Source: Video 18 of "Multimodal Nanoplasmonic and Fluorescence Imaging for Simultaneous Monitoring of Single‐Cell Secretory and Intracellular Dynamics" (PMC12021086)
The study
The authors combine a label-free gold nanohole array sensor with fluorescence microscopy to follow, in single living cells held in open-top microwells, what is secreted and what happens inside the cell.

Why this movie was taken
It belongs to the cell cycle application. A rat IgM-secreting B2A2 hybridoma cell, stably transduced with the PIP-FUCCI cell cycle reporters (imaged in other channels, not shown here), sits on a sensor coated with anti-IgM antibody. This is the computed secretion map: signal outside the cell is the change in sensor intensity since the first frame (850 and 875 nm channels combined), reporting IgM captured on the surface, in arbitrary units. The area occupied by cells is excluded. The thin white line is the cell boundary segmented from bright-field; the dashed circle is probably the microwell outline (wells are 150 µm wide), but the paper does not say. Single panel, 15 min per frame, clock in minutes, 0 to 720 min. No scale bar visible.

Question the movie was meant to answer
Where and when does captured IgM signal appear around the cell, and how does it change over the cell cycle?

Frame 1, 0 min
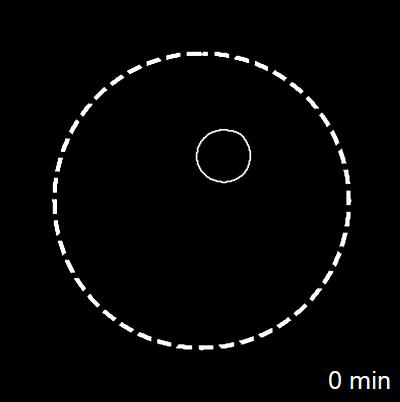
The system is one hybridoma cell, a B-lineage fusion cell that makes and secretes IgM continuously. In antibody-secreting cells generally, heavy and light chains are assembled in the ER into large polymers, usually pentamers with a J chain, which pass through the Golgi and leave by constitutive exocytosis without needing a trigger. Released IgM diffuses outward, and the anti-IgM on the gold catches some of it. Bound protein raises the local refractive index and shifts the nanohole resonance, so the map should build up as a running total: its level reflects IgM accumulated, and its rate of rise reflects secretion, as long as capture sites remain free. Capture should favour the surface beside the cell, where IgM is most concentrated. The experiment asks whether output changes as the cell grows and divides.

At 0 min a single, nearly circular cell sits off-centre, probably within its microwell. Hybridomas grow loosely attached or in suspension, so this roundness does not indicate mitosis, and its cycle phase cannot be read here. The surroundings are blank because this frame is the baseline; the cell may already be secreting, and IgM bound earlier would be subtracted. Release beneath the cell is also hidden by the mask.

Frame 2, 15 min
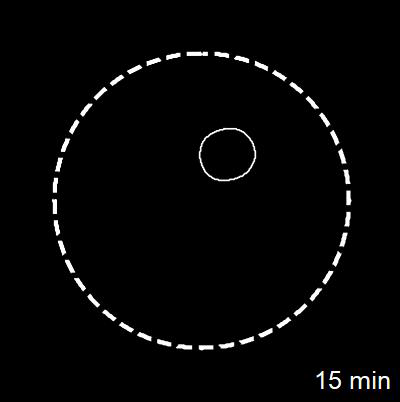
The cell is probably already secreting, but this panel cannot show it: the panel contains only outlines, so its blankness does not measure IgM. The matching secretion map of the same cell (Supplemental Video 17, identical outlines) shows a first, faint halo hugging the cell at 15 min. IgM leaving by constitutive exocytosis is diluted as it diffuses into the open well, so the antibody beside the cell should load first, as that halo suggests. One faint frame could still include a small change in the optics. Capture under the cell, where it should be strongest, is masked in both.

The cell itself has shifted by only a small fraction of its diameter and become slightly less round. This fits a loosely attached cell rocking or flexing its actin cortex, though passive drift or small differences in outlining could also explain it. Nothing here indicates division or a change in cycle phase.

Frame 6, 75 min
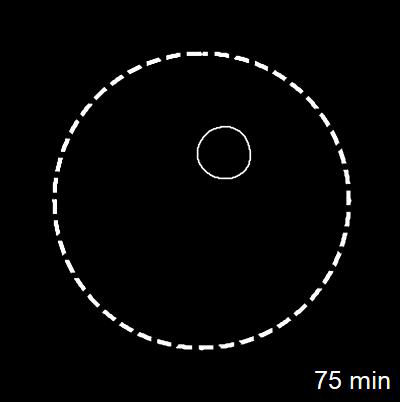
The cell is now steadily loading the antibody around itself, although this outline-only panel does not show it. In the matching map of the same cell (Supplemental Video 17) the captured IgM forms a halo by 75 min that is brightest beside the cell and fades outward. That gradient is expected when a single source releases protein that diffuses away and is caught on the way. The halo has grown at nearly every step since 15 min, so release looks continuous rather than a single burst.

The cell flexes between rounder and slightly angular shapes but stays within a small fraction of its diameter, so it does not migrate. The bright-field companion shows the well wall lying outside the dashed circle, so if the well is 150 µm the outline is about 21 µm wide, large but plausible for a hybridoma. It shows no sustained enlargement, elongation or furrow, so there is no sign of division.

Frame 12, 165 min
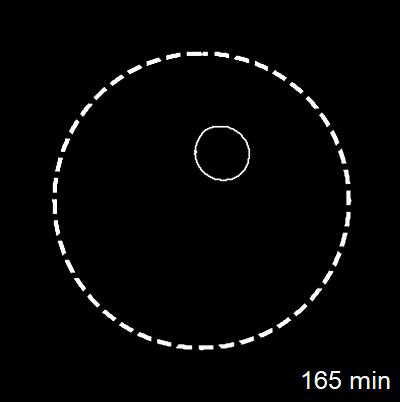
The cell keeps secreting: in the matching map of the same cell (Supplemental Video 17) the captured IgM a few micrometres away has roughly tripled in display brightness since 75 min, and the halo has spread outward. The blank surroundings in this panel therefore say nothing about output, since it carries only outlines. A hybridoma that secretes continuously should have IgM at every stage from ER to surface, which fits a rise without a visible lag or burst. Brightness on the map is not calibrated, so it gives a trend and not a number of molecules.

The cell flexes in changing directions, most stretched at 150 min at about 1.1 times as long as wide, then becomes rounder, probably through cortical flexing or rocking. Its outlined area is about 6% larger than at 75 min, but that is close to the frame-to-frame variation, so growth is not yet established. No furrow or lasting elongation suggests division.

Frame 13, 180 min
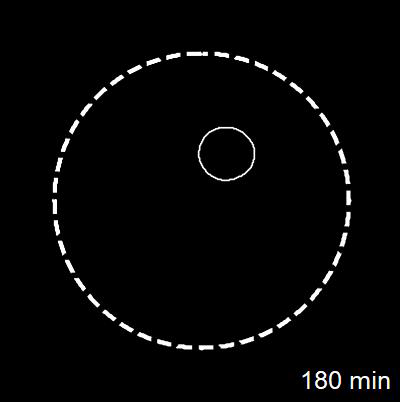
The cell shifts sideways by about 2 µm, taking the well wall seen in the bright-field companion as 150 µm across. Both its leading and trailing edges move the same way, so the body has translated rather than bulged on one side. A loosely held hybridoma could do this by rolling, by cortical flexing or by passive drift, and one step does not show directed migration.

The captured IgM in the matching map (Supplemental Video 17) is nearly unchanged over these 15 min, and a single step is too short to call a pause. The thin crescent the move uncovers tells us nothing about release under the cell: the map leaves out surface the cell has covered before, as the lasting dark rim around the cell in that companion shows.

The cell is marginally wider and shorter, with almost unchanged area and no furrow, so neither growth nor division is evident.

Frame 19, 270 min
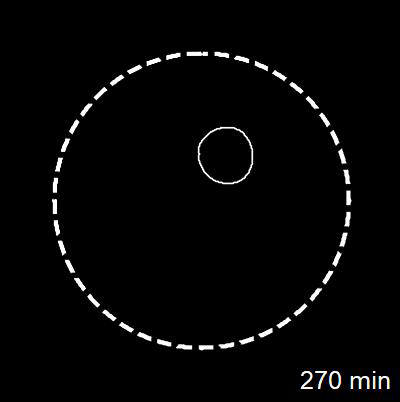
The cell is an active secretor, and its running total keeps climbing: in the matching map of the same cell (Supplemental Video 17) the captured IgM near the cell has nearly doubled in display brightness since 180 min and now forms a strong halo. Because bound IgM accumulates, a rising level means ongoing release, and nothing here suggests the capture sites are full. This panel shows only outlines, so low output cannot be read from its blankness. The map dips briefly at 195 min and recovers at once; loss of bound IgM would not reverse so fast, so a shift in the optics is more likely than a change in secretion.

The cell stays round to 210 min, then turns slightly angular, and from 240 to 270 min its longer axis switches direction between frames. Such reversals fit cortical actomyosin flexing or rocking, rather than steady elongation toward division. The sideways step at 180 min did not continue, which argues against directed migration. The outlined area is about 5% larger than at 180 min and about 12% larger than at 75 min, a gradual gain that begins to look like growth, although flattening could contribute. No furrow appears.

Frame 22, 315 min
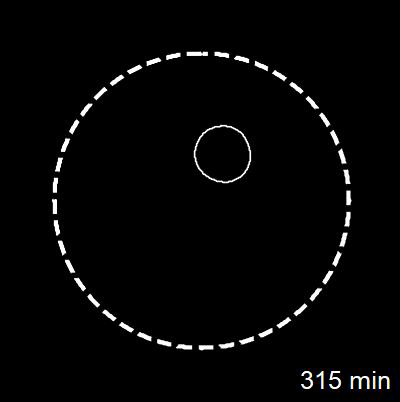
The cell goes on secreting as it slowly enlarges: in the matching map of the same cell (Supplemental Video 17) the captured IgM around it gains about another quarter in display brightness since 270 min. The body shifts by about 1.4 µm from its 270 min position, taking the well wall in bright-field as 150 µm across. This slow shift fits rolling or cortical flexing, although passive drift remains possible. The strip of sensor it uncovers lies in the excluded area and says nothing about capture under the margin.

The outlined area is only 1–2% larger than at 270 min, but the small gains add up to about 13% since 75 min and follow a steady upward trend. This supports biosynthetic growth, although flattening would also enlarge the outline. The cell stays nearly round without a furrow, so division is not evident. In the companion movie of the red cell cycle reporter, which behaves like mCherry-Gem and is confined to S and G2 in other cells (PMC11564245), the signal is high, so the cell is probably past G1.

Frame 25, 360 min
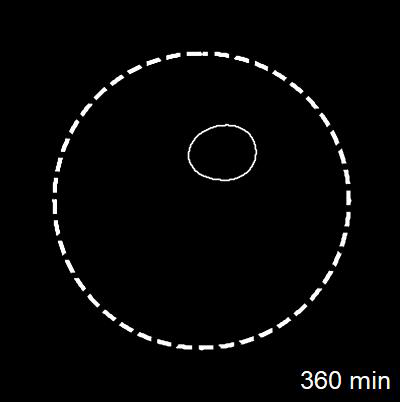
The cell has probably entered mitosis between 330 and 345 min. It is slightly angular at 330 min and almost perfectly round and larger by 345 min; in the companion reporter movie (Supplemental Video 16) the mCherry-Gem signal, earlier concentrated in the nucleus, then fills the whole cell, as expected when the nuclear envelope breaks down. By 360 min the cell has stretched to about 1.25 times as long as wide, but this is not yet anaphase: the reporter is still bright, and in cycling cells Geminin is normally destroyed by APC/C around anaphase. A cortical bulge or a rocking spindle could cause the stretch.

The outlined area is about 20% larger than at 315 min, too fast for biosynthetic growth alone; mitotic swelling or flattening probably contributes.

In the matching secretion map (Supplemental Video 17) captured IgM rises to 330 min and then levels off. This fits the slowed secretory traffic known in mitotic cells; a plateau before division was also seen in hybridomas on an earlier version of this sensor (PMC10365996). Filling of the nearest capture sites is an alternative.

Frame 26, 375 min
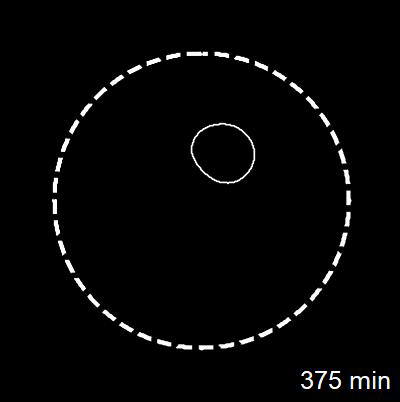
The cell stays in mitosis without dividing yet. It pulls in both ends of its long axis, becomes rounder, and now has a weaker elongation along a different, oblique direction, with one flank flattened. No furrow appears, and the companion reporter movie (Supplemental Video 16) still shows bright mCherry-Gem throughout the cell, so APC/C has probably not begun to destroy it and the chromosomes are likely not yet separated. A changing long axis in a cell held before anaphase would fit spindle rocking or cortical flexing; the spindle itself is not visible.

The outlined area falls by only a few percent, so most of the enlargement since 315 min persists. That suits a swollen or flattened mitotic cell better than a momentary bulge.

Captured IgM in the matching map (Supplemental Video 17) is flat compared with 360 min, so the levelling off since 330 min continues, consistent with reduced export during mitosis.

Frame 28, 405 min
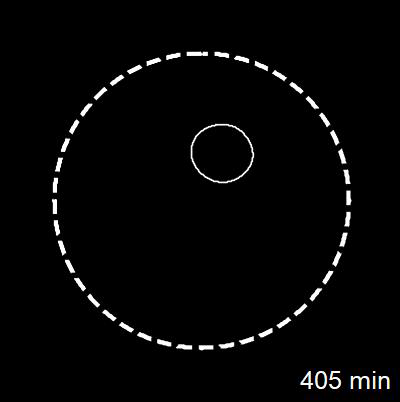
The cell relaxes back toward a circle while it remains in a prolonged mitosis. It fills out the flank that was flattened at 375 min, mostly by 390 min, and loses most of its oblique elongation by 405 min. In the companion reporter movie (Supplemental Video 16) mCherry-Gem still fills the whole cell at full strength, an hour after it spread out of the nucleus. Anaphase therefore has probably not begun, and the stretch at 360 min was a passing shape change within mitosis. Waiting this long would fit a spindle checkpoint that is not yet satisfied, although that is a guess. Tiny nicks in the outline at 390 min are gone or fainter by 405 min and are too small to read as a furrow.

The outlined area slips by only a few percent and stays about 15% above 315 min, so the swollen or flattened posture has lasted an hour.

In the matching map (Supplemental Video 17) captured IgM does not rise; it dips slightly across the field at 405 min, more likely an optical shift than loss of bound IgM. Export still seems paused.

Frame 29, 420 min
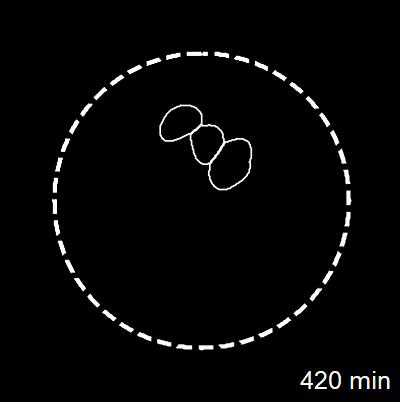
The cell has divided within the last 15 minutes, and into three bodies rather than two. They lie in a chain pressed flat against each other, with the middle one smallest and one end body clearly largest. The bright-field companion (Supplemental Video 15) shows the same three lobes plus a tiny separate fragment beside the smaller end body. The mCherry-Gem reporter (Supplemental Video 16) has fallen to about 15% of its 405 min level, equally in all three, as expected when APC/C destroys Geminin at mitotic exit. The combined footprint is roughly a third larger than the mother's, about what is expected if one rounded volume splits into several smaller ones.

A tripolar division is plausible: hybridomas arise by cell fusion, carry unstable genomes and can have extra centrosomes. The middle body could instead be a lobe or cortical bleb of one daughter in an unsettled cytokinesis; chromosomes and midbodies are not visible. The rounding and enlargement from 345 min fit a mitosis of more than an hour, and multipolar spindles often delay anaphase.

In the matching map (Supplemental Video 17) captured IgM has not risen, apart from a bright spot where the fragment lies, probably the fragment's own refractive index.

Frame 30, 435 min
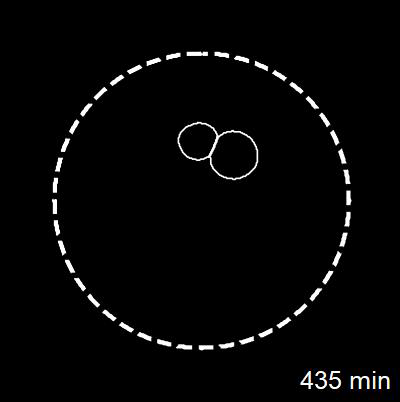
The division leaves two rounded, touching bodies of unequal size instead of three. The most likely account is incomplete cytokinesis: one furrow relaxed, and two of the bodies reopened into one. In HeLa cells, bridges between new daughters can pull them back into a single binucleate cell (described in PMC6721694). The larger body is about 19 µm across and the smaller about 15 µm if the well wall is 150 µm across, giving roughly twice the volume if both are spheres. That ratio fits a re-fusion but does not prove it, and the outlines cannot show which bodies merged. Retraction of a transient lobe after an ordinary but unequal division could look the same. The bright-field companion shows no third body lying over the pair.

The group has shortened by about a third and its outlined area has fallen by roughly a fifth, as expected when stretched telophase cells round up and pull together.

In the matching map (Supplemental Video 17) captured IgM is still level with 420 min, so export has not visibly recovered. The surface the end bodies have left is excluded from that map.

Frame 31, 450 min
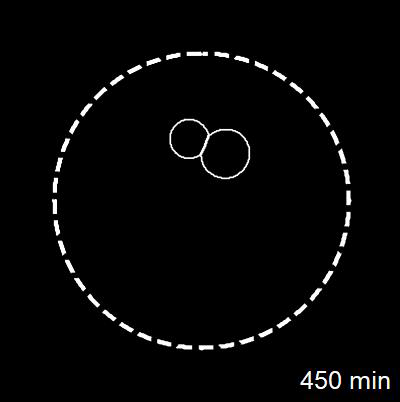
The daughters have probably resumed secretion. In the matching map (Supplemental Video 17) captured IgM, flat since about 330 min, rises by about a fifth in this single interval on all sides of the pair. In other mammalian cells, the Golgi reassembles and secretory traffic recovers around mitotic exit, and on an earlier version of this sensor both daughters of a hybridoma secreted after mitosis (PMC10365996). One frame can include an optical shift, so the size of the step is uncertain.

The two cells have settled into a stable pair that travels as one unit, about 3.5 µm in 15 min if the well wall is 150 µm across, with the smaller cell leading. Their spacing, axis and contact length barely change, so something holds them together, probably adhesion or a midbody bridge left by cytokinesis, although the bridge itself is not visible. Rolling, cortical flexing or drift could drive the step, and one step does not show directed migration.

The smaller cell loses its slight elongation and no third body reappears. This supports a two-cell outcome, but cannot separate re-fusion from an ordinary unequal division with a transient lobe.

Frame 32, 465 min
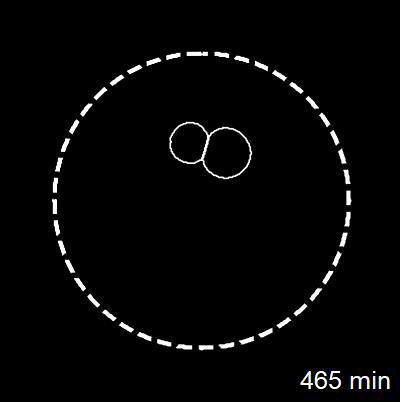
The daughters stay joined but pivot about their contact. The smaller one swings about 1.7 µm around the larger, which barely moves, if the well wall is 150 µm across, and the pair's axis turns by about 7°. The pair's larger move in the previous interval therefore does not continue, which argues against directed migration and for rolling, cortical flexing or drift of a loosely held pair.

The flat contact lengthens by roughly 10% as the cells draw slightly closer. Adhesion or relaxing cortical tension after mitosis could do this, and a midbody bridge may still tether them, but neither is visible. Both cells are outlined only 1–4% larger, which is within earlier variation. No third body returns, so the unequal two-cell outcome holds.

Captured IgM in the matching map (Supplemental Video 17) rises again, by nearly a tenth, so the gain at 450 min was not a one-frame flicker and the pair is releasing IgM.

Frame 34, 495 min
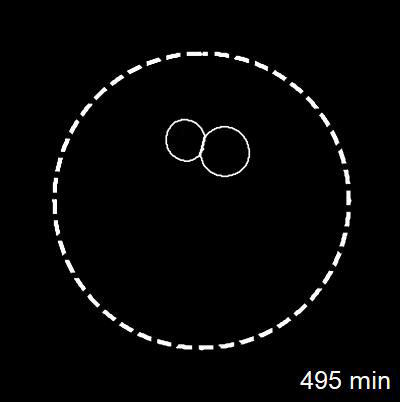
The daughters have partly pulled apart, while staying attached through a smaller contact. By 480 min their centres are about 0.7 µm farther apart, if the well wall is 150 µm across, mainly because the smaller cell moves outward. The shared border shortens by about 15%, then changes little to 495 min as both cells shift about 1 µm together. The contact lengthening I noted at 465 min was therefore temporary, not progressive adhesion or relaxation.

Weaker adhesion, stiffer actomyosin cortices rounding each cell, or simple rolling could peel the border back. In other mammalian cells, abscission of the midbody bridge often takes an hour or more, so a bridge may still tether these daughters 75 minutes after they were first outlined separately; it is not visible. The pair's axis has stopped turning, and their unequal sizes persist.

The pair goes on secreting, since captured IgM in the matching map (Supplemental Video 17) ends about 5% higher than at 465 min despite a small dip at 480 min.

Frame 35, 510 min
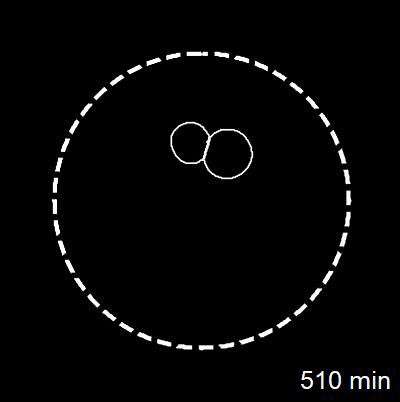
The daughters settle back against each other, undoing most of the partial separation seen by 480 min. Their centres come about 0.7 µm closer, if the well wall is 150 µm across, and their flat border lengthens by roughly 10%. The looser contact I described at 495 min was therefore not a step toward lasting separation. A border that shortens and recovers within half an hour suggests reversible adhesion balanced against cortical tension, although rocking of the pair could also do this. A midbody bridge may still limit their separation, but it remains unseen.

The pair also moves about 2 µm with its axis almost unchanged. The larger cell now leads, whereas the smaller led at 450 min, which again favours rolling or drift over directed migration.

Neither daughter changes size beyond variation in this step. Captured IgM in the matching map (Supplemental Video 17) edges up by a few percent, so release continues 90 minutes after division.

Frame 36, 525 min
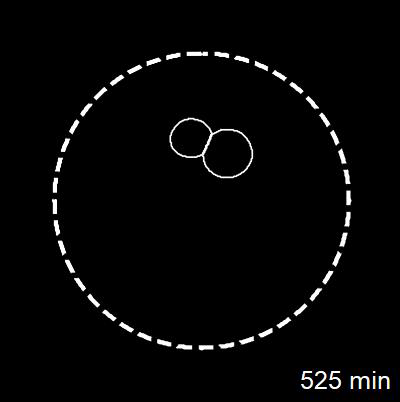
The daughters pivot again about their contact, as they did by 465 min: the smaller swings about 2 µm around the larger, which stays almost in place, if the well wall is 150 µm across. The pair's axis turns by about 6°, and the flat border turns with it at nearly constant length, while the centres stay about the same distance apart. The closer contact regained at 510 min has therefore largely held. Either the adhesion patch slides or re-forms over the larger cell's surface, or the larger cell spins in place with its partner attached; its nearly circular outline would hide that spin. A midbody bridge could act as the hinge but remains unseen. The smaller cell also changes from slightly tall to slightly wide with little change in area, which fits rolling or cortical flexing rather than growth.

Captured IgM in the matching map (Supplemental Video 17) again gains a few percent, so this reshuffling of the pair does not interrupt secretion.

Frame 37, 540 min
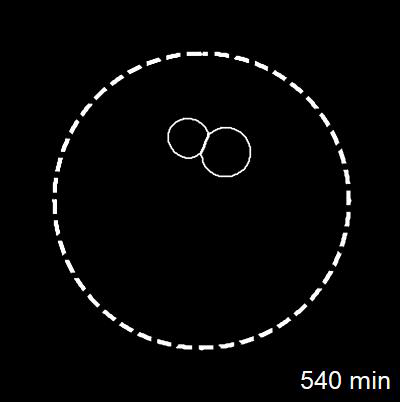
The daughters stop pivoting and shift together by about 1 µm, if the well wall is 150 µm across, with the smaller cell slightly ahead. Their spacing is nearly unchanged and the flat border is only a few percent shorter, within earlier variation, so the contact regained at 510 min still holds. Lasting adhesion or an unseen midbody bridge could keep them paired, while rolling or drift moves them. The smaller cell goes from slightly wide back to nearly round without a clear change in area, which again fits cortical flexing rather than growth.

Two hours after the daughters were first outlined they are in G1 and secreting. Their mCherry-Gem reporter (Supplemental Video 16) is still near its post-division low in both cells, and captured IgM in the matching map (Supplemental Video 17) gains about another 5%. This fits a Golgi that has reassembled and resumed export, with secretion running before the next S phase. Whether the two cells contribute equally cannot be separated, because their haloes overlap.

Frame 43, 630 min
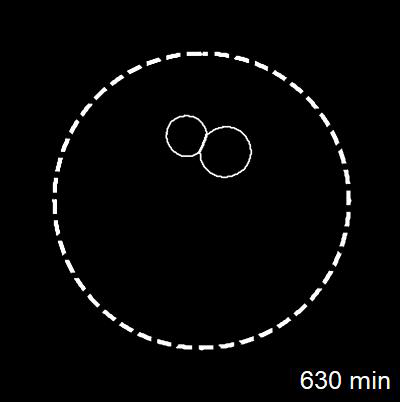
Both daughters appear to be growing and leaving G1. The larger cell's diameter rises by about 3%, in small steps that hardly reverse, most of them by 570 min, and the smaller also gains about 2%. If the larger is a sphere, that is roughly 10% more volume in 90 minutes, plausible but brisk for biosynthetic growth, so some flattening may contribute. Over the same period the mCherry-Gem reporter (Supplemental Video 16) more than doubles in both cells almost in step, beginning around 555–570 min. Since this reporter is confined to S and G2 in other cells (PMC11564245), both daughters have probably entered S phase, despite their unequal sizes.

The pair has become steadier: the larger cell hardly moves, while the smaller ends about 1 µm farther out, if the well wall is 150 µm across. Their flat border stays close to its earlier length, so adhesion, perhaps with an unseen midbody bridge, still holds them.

Secretion continues: captured IgM in the matching map (Supplemental Video 17) gains about 15% over the 90 min. The brightest zone is near the top of the display scale, so this probably understates the rise.

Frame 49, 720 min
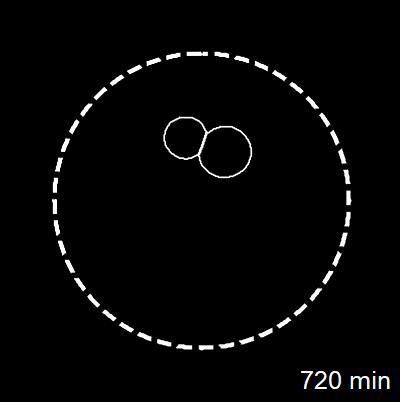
The daughters keep growing and settle more broadly against each other as the movie ends, five hours after they were first outlined. Their flat border lengthens by about 15%, partly by 660 min and again by 705 min. Strengthening adhesion or softer cortices could widen the contact, but a similar lengthening at 465 min reversed. The smaller cell moves about 1 µm around the nearly stationary larger one, mostly after 690 min, if the well wall is 150 µm across, so the pair still rocks slightly.

The outlined area rises by another 3–4% in the larger cell and about 6% in the smaller since 630 min. The trend has run upward in both since division, about 15–17% in all, which supports real growth in the new cycle, although flattening may add to it. The mCherry-Gem reporter (Supplemental Video 16) nearly doubles again in both cells, consistent with progress through S phase.

Captured IgM in the matching map (Supplemental Video 17) is at its highest and widest here, so this is a secreting line. The blank sensor in this panel reflects a missing signal layer rather than a silent cell. What the panel itself shows is the division and the growth of the daughters.

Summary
B-lineage hybridoma cells assemble IgM polymers in the ER and release them by constitutive exocytosis, and anti-IgM on the gold catches some of what diffuses past. This panel shows only the outlines of the cell and its daughters. The IgM and cell cycle statements below come from companion movies of the same cell: bright-field (Supplemental Video 15), a red reporter that behaves like mCherry-Gem (16) and the secretion map (17).

A single round cell sits in place from 0 to about 330 min, flexing and shifting by a few micrometres at most. Its outline slowly enlarges by about 10–13%, and IgM builds up around it. By 345 min it is rounder and larger and the reporter fills the cell, so it has probably entered mitosis. It stretches at 360 min, rounds by 405 min, and by 420 min has become three touching bodies in a chain, as the reporter collapses. By 435 min two remain, one clearly larger. A failed furrow with re-fusion could explain this, but so could an unequal division with a transient lobe.

The daughters stay attached for about five hours, pivoting while their contact loosens by 480 min, recovers by 510 min and ends broader at 720 min. Both enlarge gradually, by about 15–17%.

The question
This panel cannot answer it: its surroundings are empty throughout, which reflects a missing signal layer rather than low secretion. It may be an export without the map, or another channel without signal; the frames do not say which.

The companion map does answer it. Captured IgM appears as a faint halo against the cell by 15 min, brightest nearby and fading outward. It rises to about 330 min, stays level through mitosis and division to 435 min, then climbs again from 450 to 720 min around the daughters. The reporter places the mother in S or G2 from the start, mitosis from about 345 min, exit between 405 and 420 min, and S-phase entry of both daughters from roughly 555–570 min. Secretion therefore runs before and after mitosis and pauses during it. Brightness is uncalibrated, surface the cells have covered is excluded, and the nearest zone approaches the top of the display, so rates in G1 and S cannot be compared closely.

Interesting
IgM capture levels off for about 100 min around mitosis and then resumes. A plateau before division was also seen in a hybridoma on an earlier version of this sensor (PMC10365996), where reduced protein transport in mitosis was suggested. The pause is clear in the companion map, but its cause is not measured; imaging Golgi structure and IgM cargo through mitosis would test it.

Three bodies become two within 15 min. This could be a tripolar division with re-fusion, leaving the larger daughter binucleate or with extra chromosomes. Confidence is low to moderate, as it rests on one frame and no DNA is visible. Imaging DNA, centrosomes and membrane every 1–2 min would test it.

The daughters keep unequal sizes, the larger having roughly twice the volume if both are spheres, yet their reporter rises almost in step. Size alone therefore does not seem to set when they enter S phase here; confocal volumes and DNA content would show whether the inequality is real. What keeps them attached, adhesion or a delayed midbody bridge, is a guess; a midbody marker or cutting the bridge would tell.

